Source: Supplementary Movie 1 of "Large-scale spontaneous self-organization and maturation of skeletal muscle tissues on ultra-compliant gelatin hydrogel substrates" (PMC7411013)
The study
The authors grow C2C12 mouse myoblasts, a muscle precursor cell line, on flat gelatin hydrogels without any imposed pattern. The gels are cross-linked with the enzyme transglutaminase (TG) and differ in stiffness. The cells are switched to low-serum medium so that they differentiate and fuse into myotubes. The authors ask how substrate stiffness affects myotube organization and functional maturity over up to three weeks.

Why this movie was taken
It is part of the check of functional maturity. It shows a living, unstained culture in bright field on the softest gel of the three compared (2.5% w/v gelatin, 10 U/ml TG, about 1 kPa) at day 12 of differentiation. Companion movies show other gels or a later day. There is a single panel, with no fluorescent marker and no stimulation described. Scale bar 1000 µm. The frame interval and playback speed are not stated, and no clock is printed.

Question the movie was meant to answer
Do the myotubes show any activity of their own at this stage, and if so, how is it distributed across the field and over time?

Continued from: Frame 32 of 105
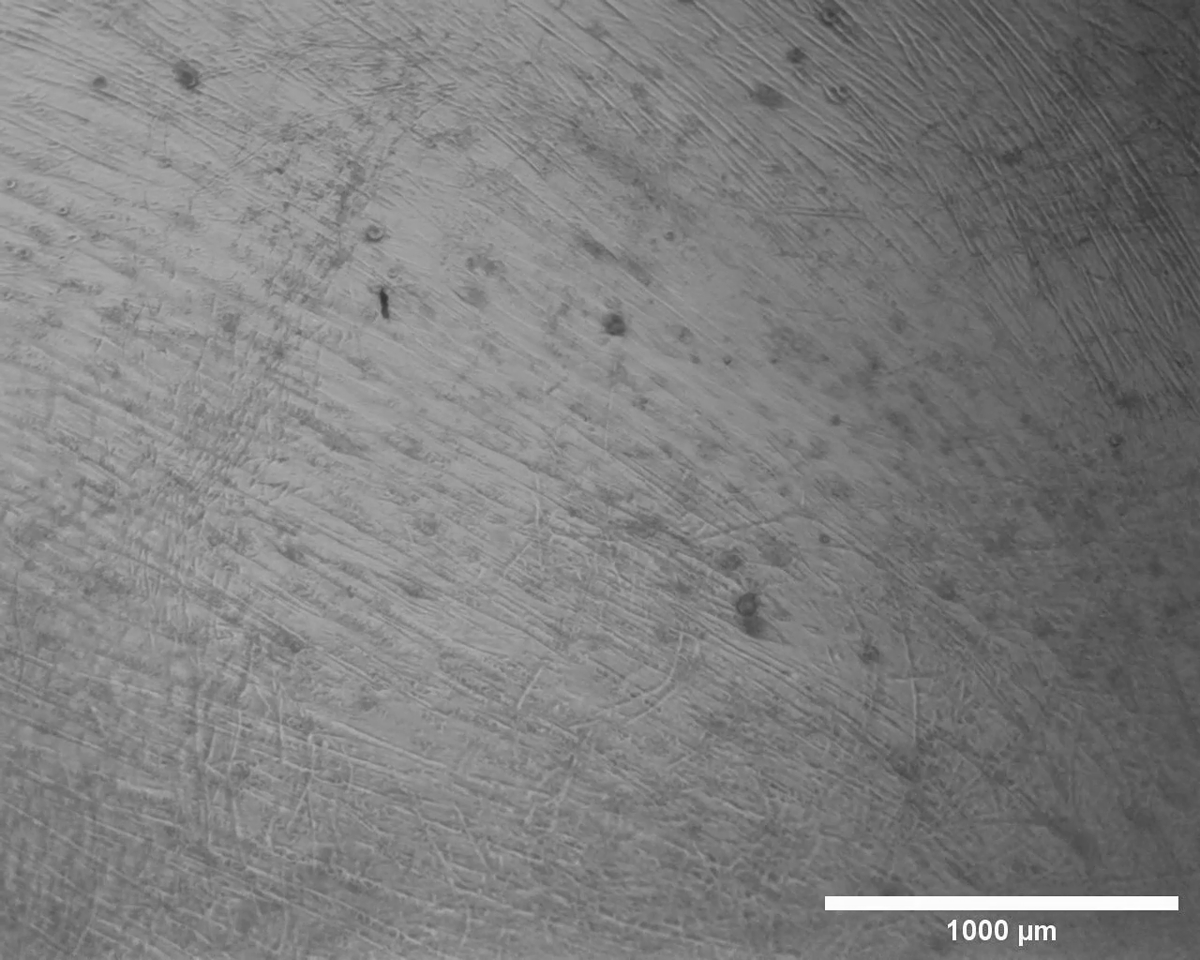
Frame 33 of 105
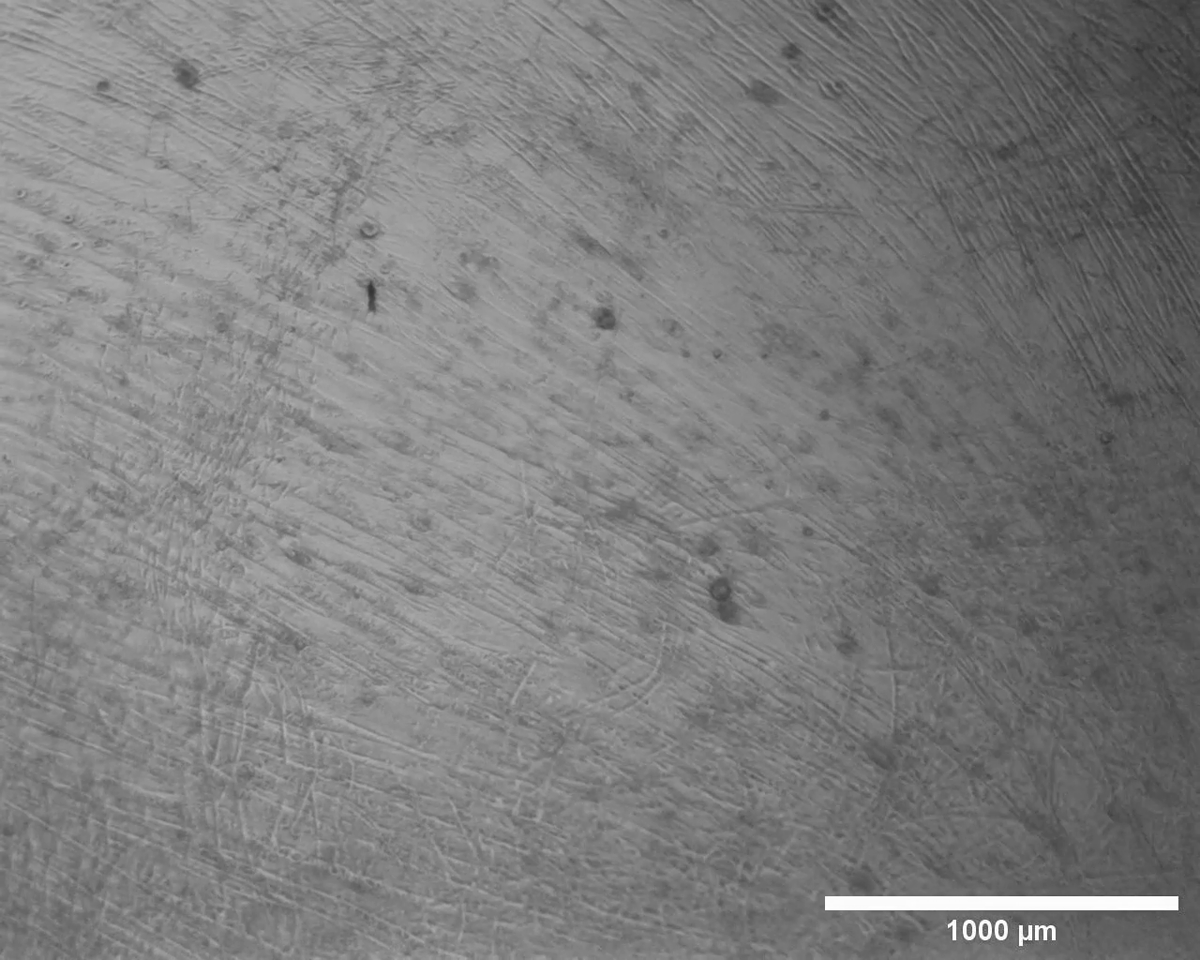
The sixth twitch, already under way in the upper regions at frame 32, reaches the lower centre before that has finished relaxing from the fifth. The lower centre, which still owed about 35 µm of recoil, is instead pulled nearly 90 µm up and left, the rod about 40 µm and the centre about 30 µm. Tissue at the far left moves roughly 40 µm right and down, so bundles are again shortening between them.

Upper-right bodies now return about 15–20 µm while the lower centre is drawn in, as in the second to fourth beats. The renewed upper pull one frame earlier was therefore probably the start of this twitch, and the usual order, upper regions first, holds, though passive pull remains possible.

The gap since the last onset is only two or three frames, well below the five to seven between the earlier pulls on the lower centre, so pacing includes premature beats. The lower centre now sits about 120 µm from rest, little more than the roughly 115 µm of the third twitch, so residual tension from the preceding beat adds at most a few micrometres to the peak.

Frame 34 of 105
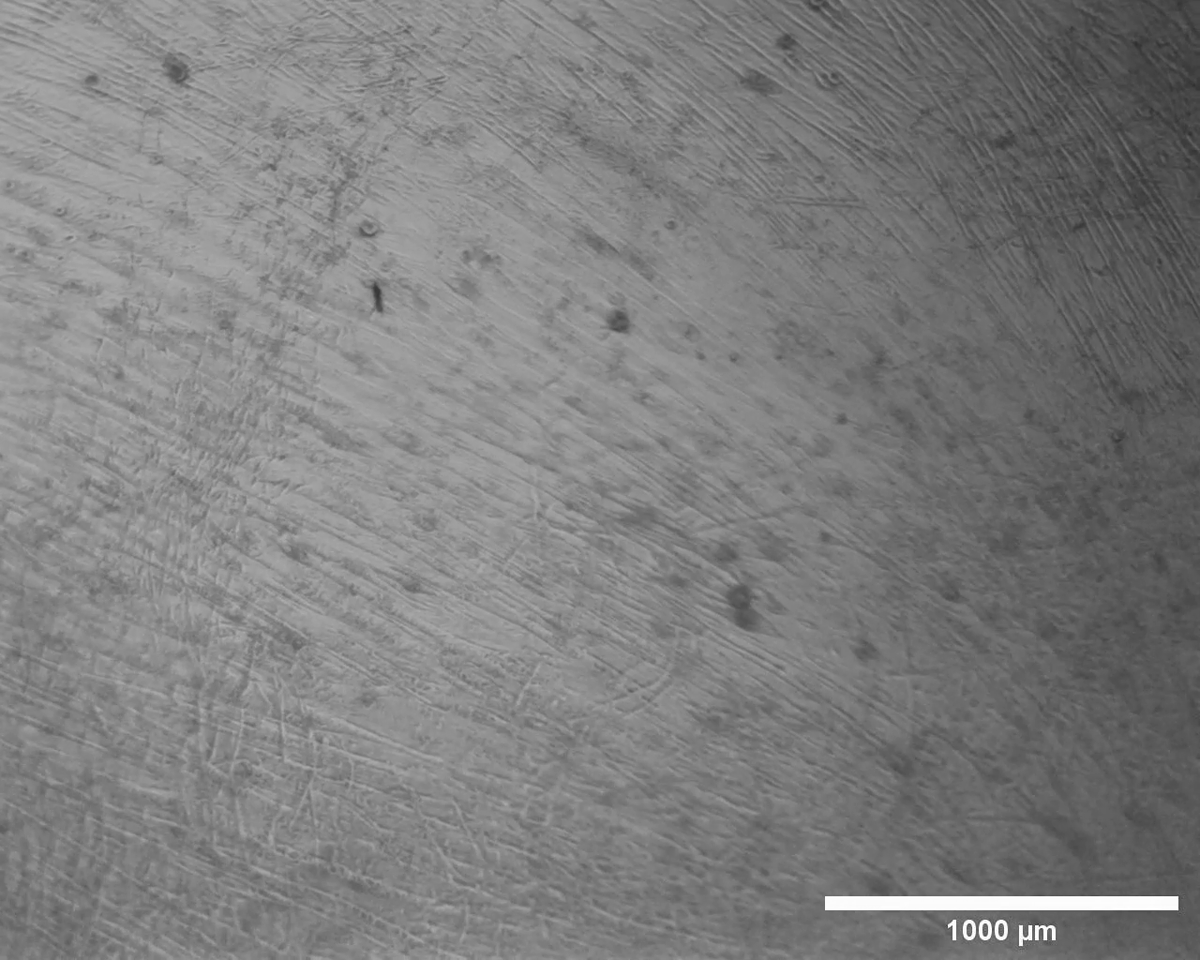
The muscle sheet relaxes from its premature sixth twitch. As in most earlier beats, the upper regions recover ahead of the lower centre. Upper-right bodies spring back a further 25–30 µm, mostly upward, and upper-left bodies move 25–35 µm up and left, repaying nearly all of their pull, while the far left edge has recovered about half. Lower-centre bodies recoil about 60 µm down and right, also only around half of their 120 µm excursion, while the centre returns nearly 40 µm. A body just above the rod stays almost still as the sheet spreads around it.

The lower centre is probably still recoiling: blur has faded the arm of the crossed processes that lies across the motion. The smaller step could reflect sampling phase, or cross-bridges and calcium persisting after two closely spaced beats; this frame cannot separate them. Unlike at frame 32, the upper right keeps letting go, so there is no sign yet of another early re-excitation there.

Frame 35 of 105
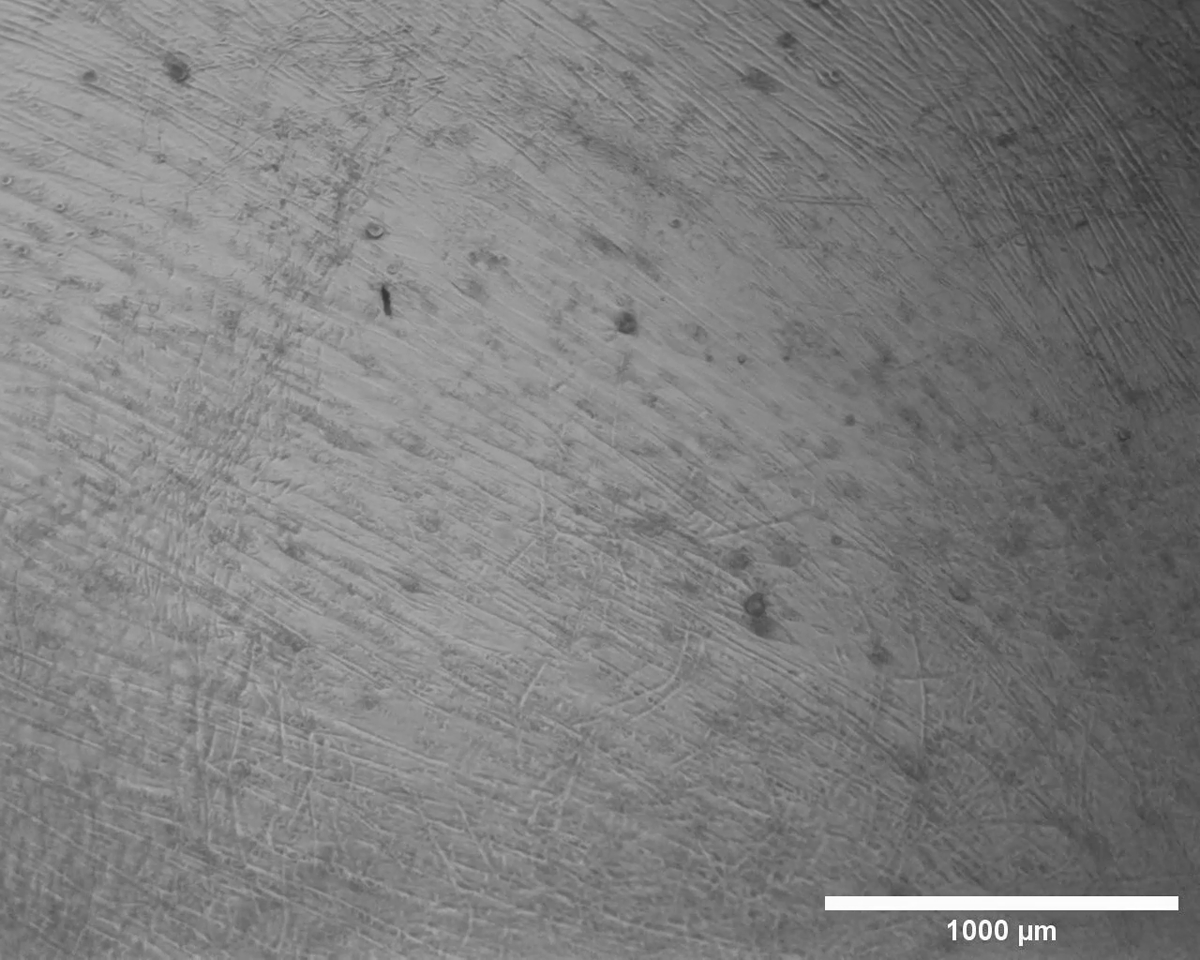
The muscle sheet nearly completes its sixth relaxation, with the lower centre again the last to let go. Bodies there recoil another 40–50 µm down and right, so with the earlier 60 µm they have repaid most of the roughly 120 µm pull, leaving perhaps 15 µm. The rod returns about 25 µm and the centre about 20 µm, while far-left tissue eases 10–20 µm up and left as the last shortened bundles lengthen.

Recoil spread over two steps also followed the first two twitches, so the smaller step at frame 34 was probably sampling phase, and lingering calcium after paired beats need not be invoked. Both arms of the crossed processes are sharp again, which suggests that the recoil is slowing.

Upper-right bodies hold almost still, so those myotubes show no new premature firing. The body above the rod, still one frame ago, now shifts nearly 20 µm down and right; the neutral zone moves late in relaxation, as it did at frame 14.

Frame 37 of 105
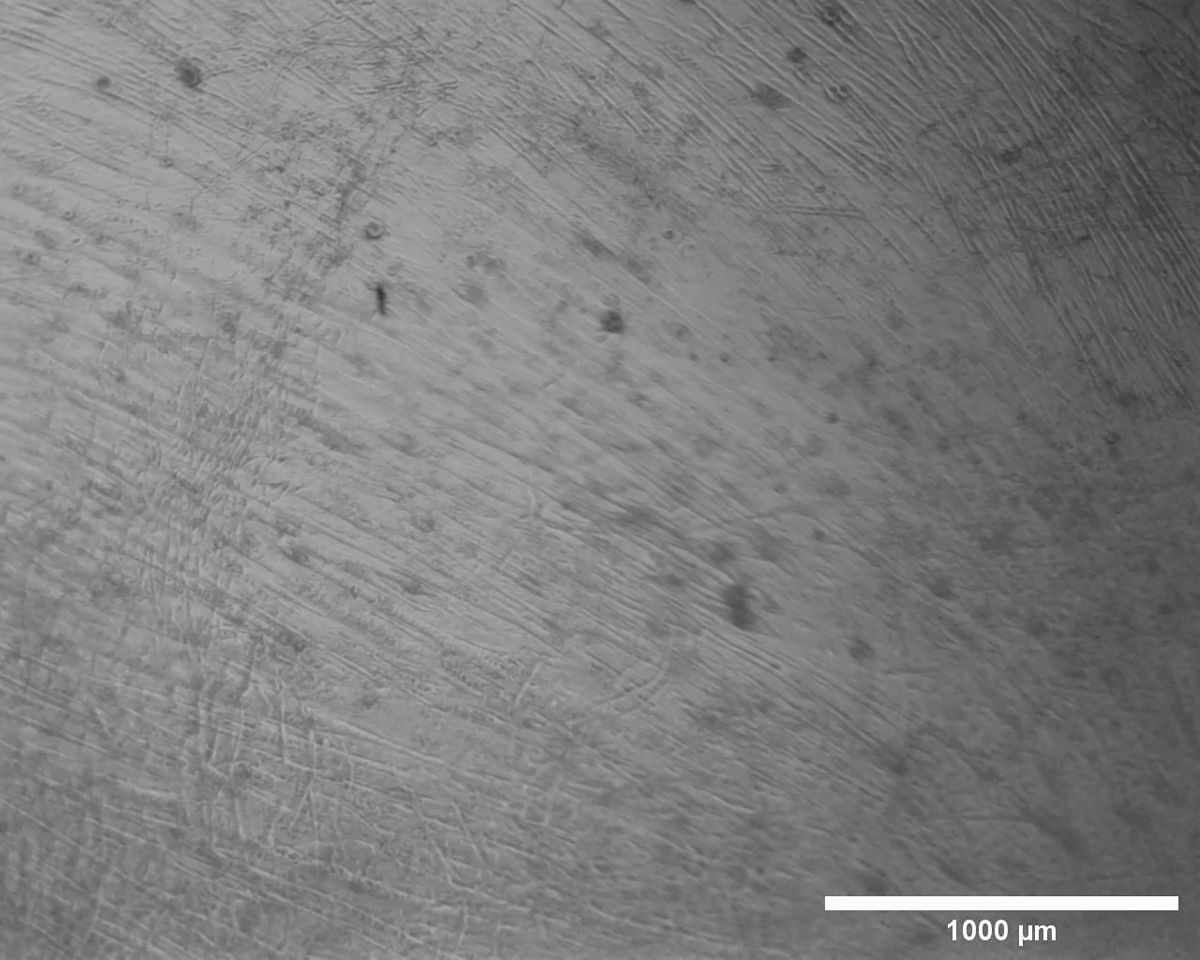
The myotube network fires a seventh twitch, this time from an almost fully relaxed sheet. By frame 36 the lower centre has crept a little under 10 µm further down and right, leaving only a few micrometres owed. Tissue then converges in one step: lower-centre bodies are pulled about 60–65 µm left and slightly up, the centre about 45 µm and the rod about 15 µm, against 35–45 µm right and down in the upper left and 45–55 µm down and right in the upper right. The body above the rod barely moves.

The upper regions have reached their usual excursion while the lower centre has not, and blur again erases the crossing arm that lies across its motion, so the pull there is probably mid-stroke.

The premature sixth beat brought no long pause. This twitch follows four frames after the lower centre was last pulled at frame 33, or five after the upper regions were at frame 32. That would suit a pacemaker reset by the early beat, though one interval cannot establish it.

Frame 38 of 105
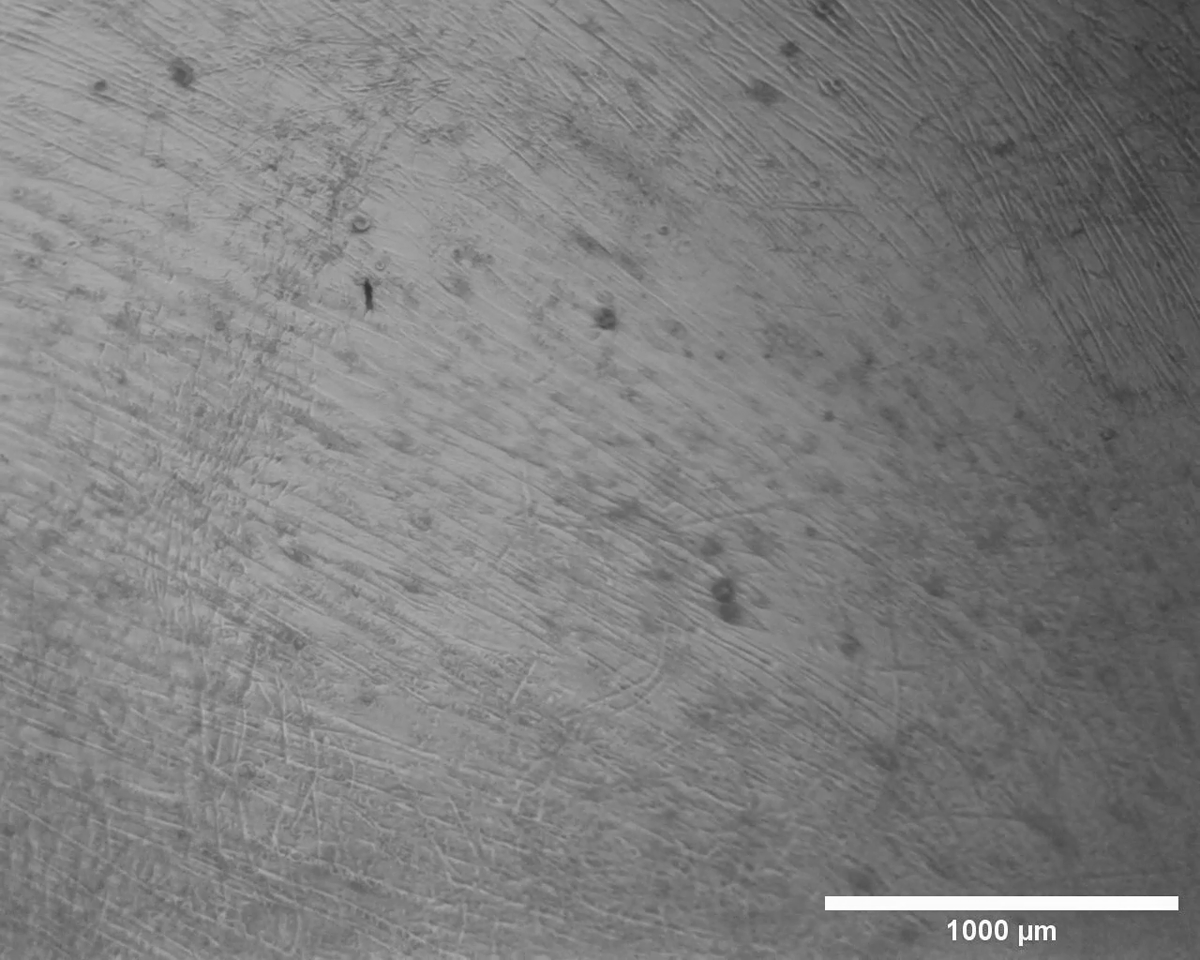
The seventh twitch is still drawing in the lower centre while the upper regions let go, which confirms that the pull there was mid-stroke. Bodies in the lower centre travel another 40 µm or so left and slightly up, for a total of about 110 µm, while tissue to their left holds nearly still, so the bundles between are still shortening. The peak again matches earlier beats, so there is no sign of fatigue or of lasting weakness after the premature pair. Upper-right bodies return about 20–30 µm up and left and upper-left bodies about 10–20 µm. The crossing arm in the lower centre is visible again but still soft, so the stroke is probably slowing without having quite stopped.

The rod and the body above it move about 40 µm up and left, roughly twice as far as the centre. Tissue between rod and centre is therefore lengthening, so the rod is not simply carried along with the centre; probably the shortening there relaxes while tension shifts toward still-active bundles nearby.

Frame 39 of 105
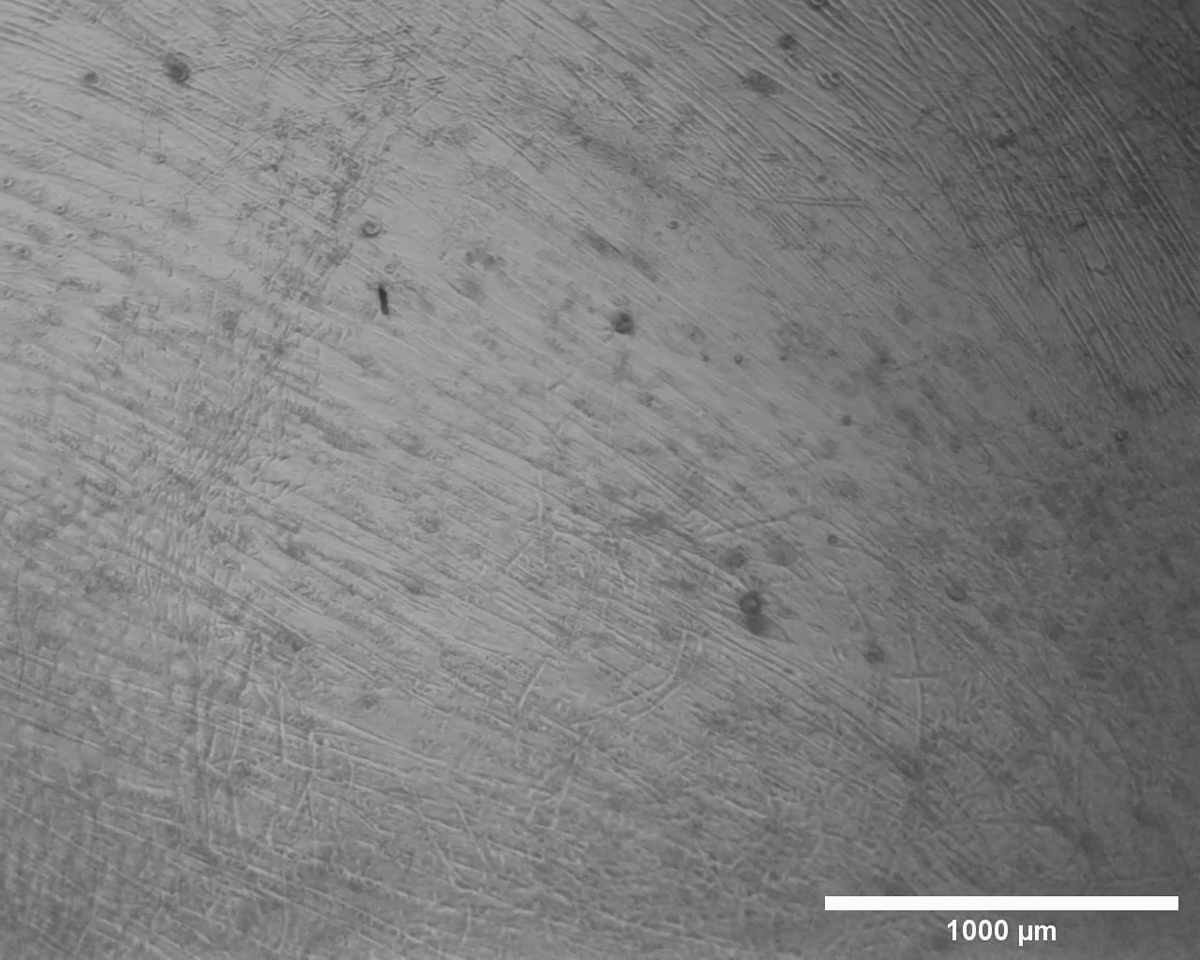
The muscle sheet relaxes from its seventh twitch, and the lower centre again makes its main recoil after the upper regions have begun to let go. Bodies there, with the crossed processes beside them, return about 75–90 µm down and right in one step, leaving roughly 20 µm of their 105–110 µm pull. The centre returns about 50 µm, while the upper left and upper right ease another 15–35 µm and 20–25 µm, mostly upward. Tissue left of the lower centre hardly moves, so the bundles in between are lengthening, probably as cross-bridges detach and the stretched gel and sheet recoil.

The rod returns about 40 µm, nearly keeping pace with the centre, so the stretch between them lengthens only slightly. That supports the idea that it had mostly relaxed one step earlier. Tissue between the rod and the far upper left, which shortened then, now spreads by some 60–75 µm. Late tension therefore probably lay there as well as in the lower centre, though elastic pull from neighbours could contribute.

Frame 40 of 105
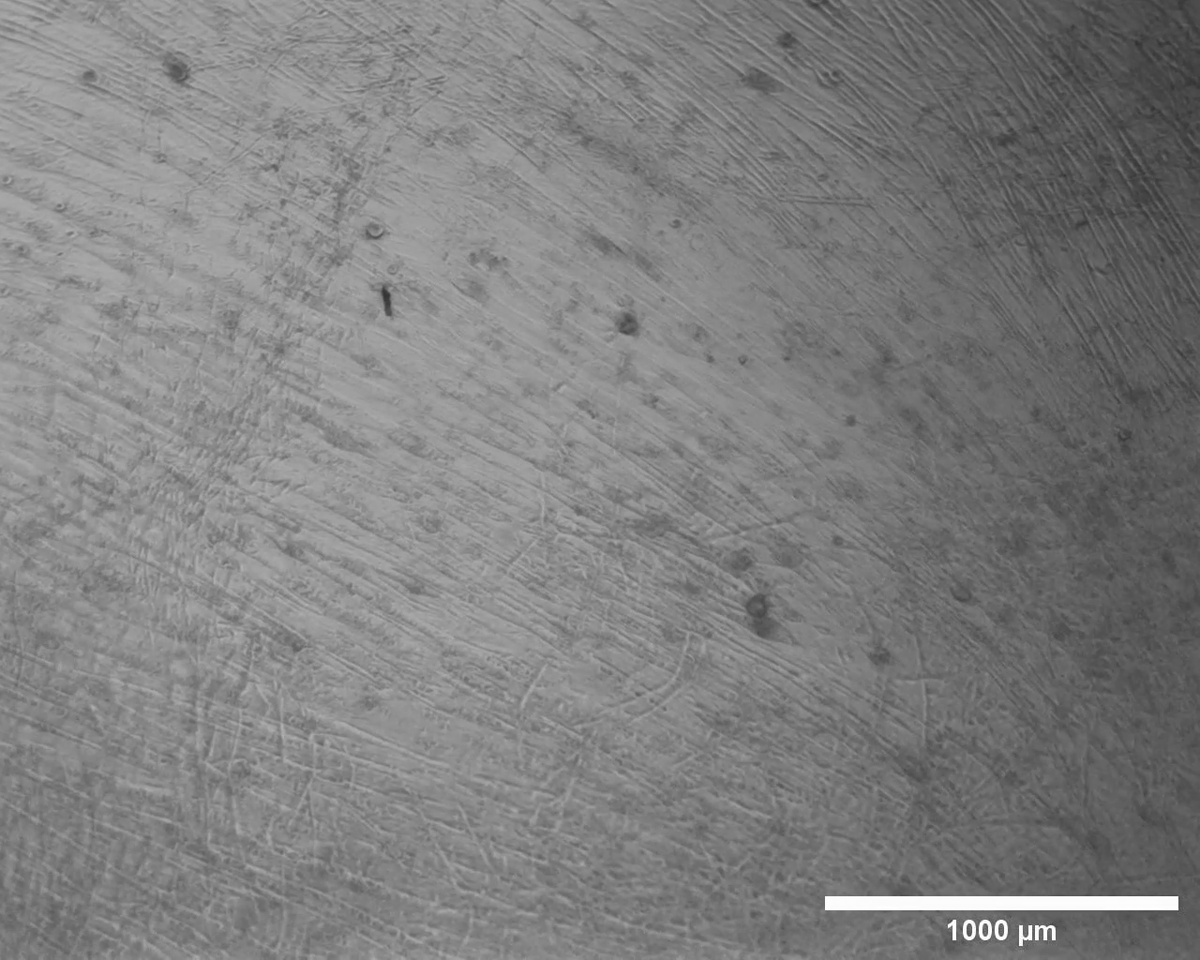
The muscle sheet finishes most of its seventh relaxation, with no new twitch. Lower-centre bodies creep another 20–25 µm down and right, repaying roughly the 20 µm still owed, after the 75–90 µm recoil one step earlier. This sharp slowing repeats the tail of earlier beats and fits viscoelastic recoil of gel and tissue, or the last cross-bridges detaching.

The creep shrinks away from the lower centre: the centre and the bodies to its lower right return about 15 µm, the rod and the body above it about 10 µm, while the upper-left and upper-right bodies hold almost still. The zone of late tension, between the rod and the far upper left, therefore lengthens only slightly now and has probably slackened too.

Three frames after onset, the fifth beat had already been followed by a premature one. Here the upper right shows no renewed pull, so early re-excitation is not a fixed consequence of each twitch.

